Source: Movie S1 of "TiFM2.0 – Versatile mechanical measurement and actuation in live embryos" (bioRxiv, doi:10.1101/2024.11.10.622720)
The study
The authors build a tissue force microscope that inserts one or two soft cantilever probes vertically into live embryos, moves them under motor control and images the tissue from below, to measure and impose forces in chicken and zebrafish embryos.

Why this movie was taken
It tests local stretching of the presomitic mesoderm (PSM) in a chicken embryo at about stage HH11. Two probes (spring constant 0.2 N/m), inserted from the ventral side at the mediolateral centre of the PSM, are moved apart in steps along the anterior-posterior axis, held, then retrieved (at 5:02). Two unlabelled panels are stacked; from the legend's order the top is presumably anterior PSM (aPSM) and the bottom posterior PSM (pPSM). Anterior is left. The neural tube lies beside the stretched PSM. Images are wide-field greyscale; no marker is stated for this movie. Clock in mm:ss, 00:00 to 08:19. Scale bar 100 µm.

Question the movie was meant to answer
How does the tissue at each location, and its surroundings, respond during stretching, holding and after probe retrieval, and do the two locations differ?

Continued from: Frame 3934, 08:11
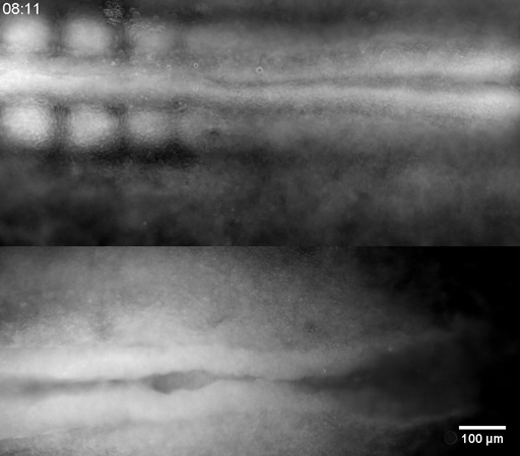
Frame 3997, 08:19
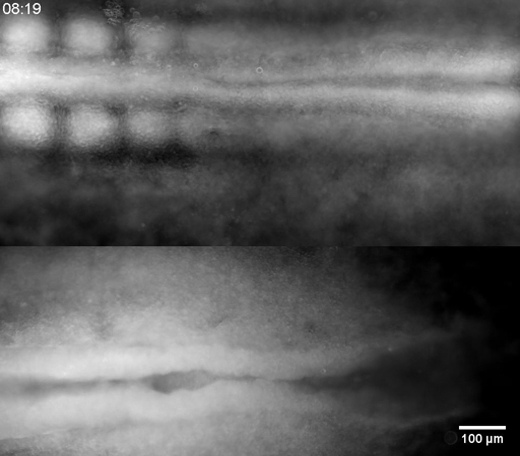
Neither PSM region changes visibly in these last eight seconds, which is too short to register the slow recovery still under way. Tissue at the aPSM probe sites approaches by well under 1 µm and the pPSM crease and spot stay about 200 µm apart. In the presumed aPSM, the somites, the neural tube and the faint slit behind the forming somite hold still, and the tube keeps a slight residual bow. In the presumed pPSM, the midline remains bent toward the stretched side.

The movie therefore ends with the pPSM close to mechanical rest and the aPSM probably still relaxing. Whatever elastic stress remains is mostly balanced by rearranged contacts and matrix, and further recovery or wound closure would need a longer recording to detect. What the movie supports is that both regions transmit the pull with decay over distance, bend the neural midline, creep for seconds to minutes under load and recover only partly, with more obvious local separation under load in the aPSM.

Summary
The PSM is the mesenchymal tissue that segments into somites, held to the neural tube by matrix and contacts. Here it behaved as a connected, viscoelastic tissue. Stepwise pulling began at about 00:15 in the presumed pPSM and 00:25 in the presumed aPSM. Four steps in each raised probe separation from about 130 µm to about 250 µm (pPSM) and 275 µm (aPSM) by 01:50.

In the aPSM, the forming somite was driven headward and shortened, while displacement faded across older somites. Dark wedges appeared behind its probes from 00:48 and grew with each later step, probably as cells parted. The pPSM showed no comparable wedges, and its mid-span lengthened somewhat more (about 60% against 50%).

During the three-minute hold both regions crept, mainly at the posterior probe: the pPSM for about half a minute, the aPSM slowly almost to the end. After retrieval at 05:02 they recoiled partly. By 08:19 the pPSM had nearly settled with its marks about 200 µm apart, while the aPSM (about 209 µm) was still shortening. The lasting deformation probably combines rearrangement and local damage. No new somite formed and no healing was evident.

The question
The movie answers this largely by description. In both regions the pull spread to nearby tissue and faded with distance (00:23–01:41). The neural tube wall beside the forming somite was dragged along, and the midline bent toward the stretched side in both panels. Shape was then nearly held, with creep (01:41–04:59), and recovery was incomplete (05:02–08:19).

The locations differ in three ways: wedges and a compressed somite only in the aPSM; creep that ends sooner in the pPSM; and recoil that is quicker and comes from both ends in the pPSM, but mostly from the tailward side in the aPSM. With one embryo region per panel, presumed panel identities, unequal final stretch and no force readout, stiffness or fluidity cannot be ranked. Other work in chick found a gradient from stiffer, elastic to softer, plastic tissue toward the posterior end (PMC11466625). Faint marks and a whole-axis movement limit the recoil comparison.

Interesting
1. The neural midline bends sideways under an axial pull. In the aPSM it largely straightens after release, but beside the pPSM about 20 µm of bend remains at 08:19, although the gap ahead of it reopens. The narrowing PSM may draw the midline in through matrix. I am confident of the bend, less so of the cause. Test: weaken fibronectin locally, or cut the PSM–neural tube interface, and repeat the stretch.

2. Creep is concentrated at the posterior probe in both panels, most lastingly in the aPSM, where the anterior probe is braced against somites. Segmented tissue may resist slow yielding better than mesenchyme. Confidence is moderate, since motor positions are not shown. Test: record the motor and probe positions together, and repeat with the probes placed at set distances from the last somite.

3. The boundary ahead of the forming somite becomes indistinct under compression, then is distinct again by 05:14. The cleft may close reversibly without cells mixing. Confidence is low to moderate, since focus and lighting changed. Test: image membrane and fibronectin labels in three dimensions, then follow whether segmentation continues normally.

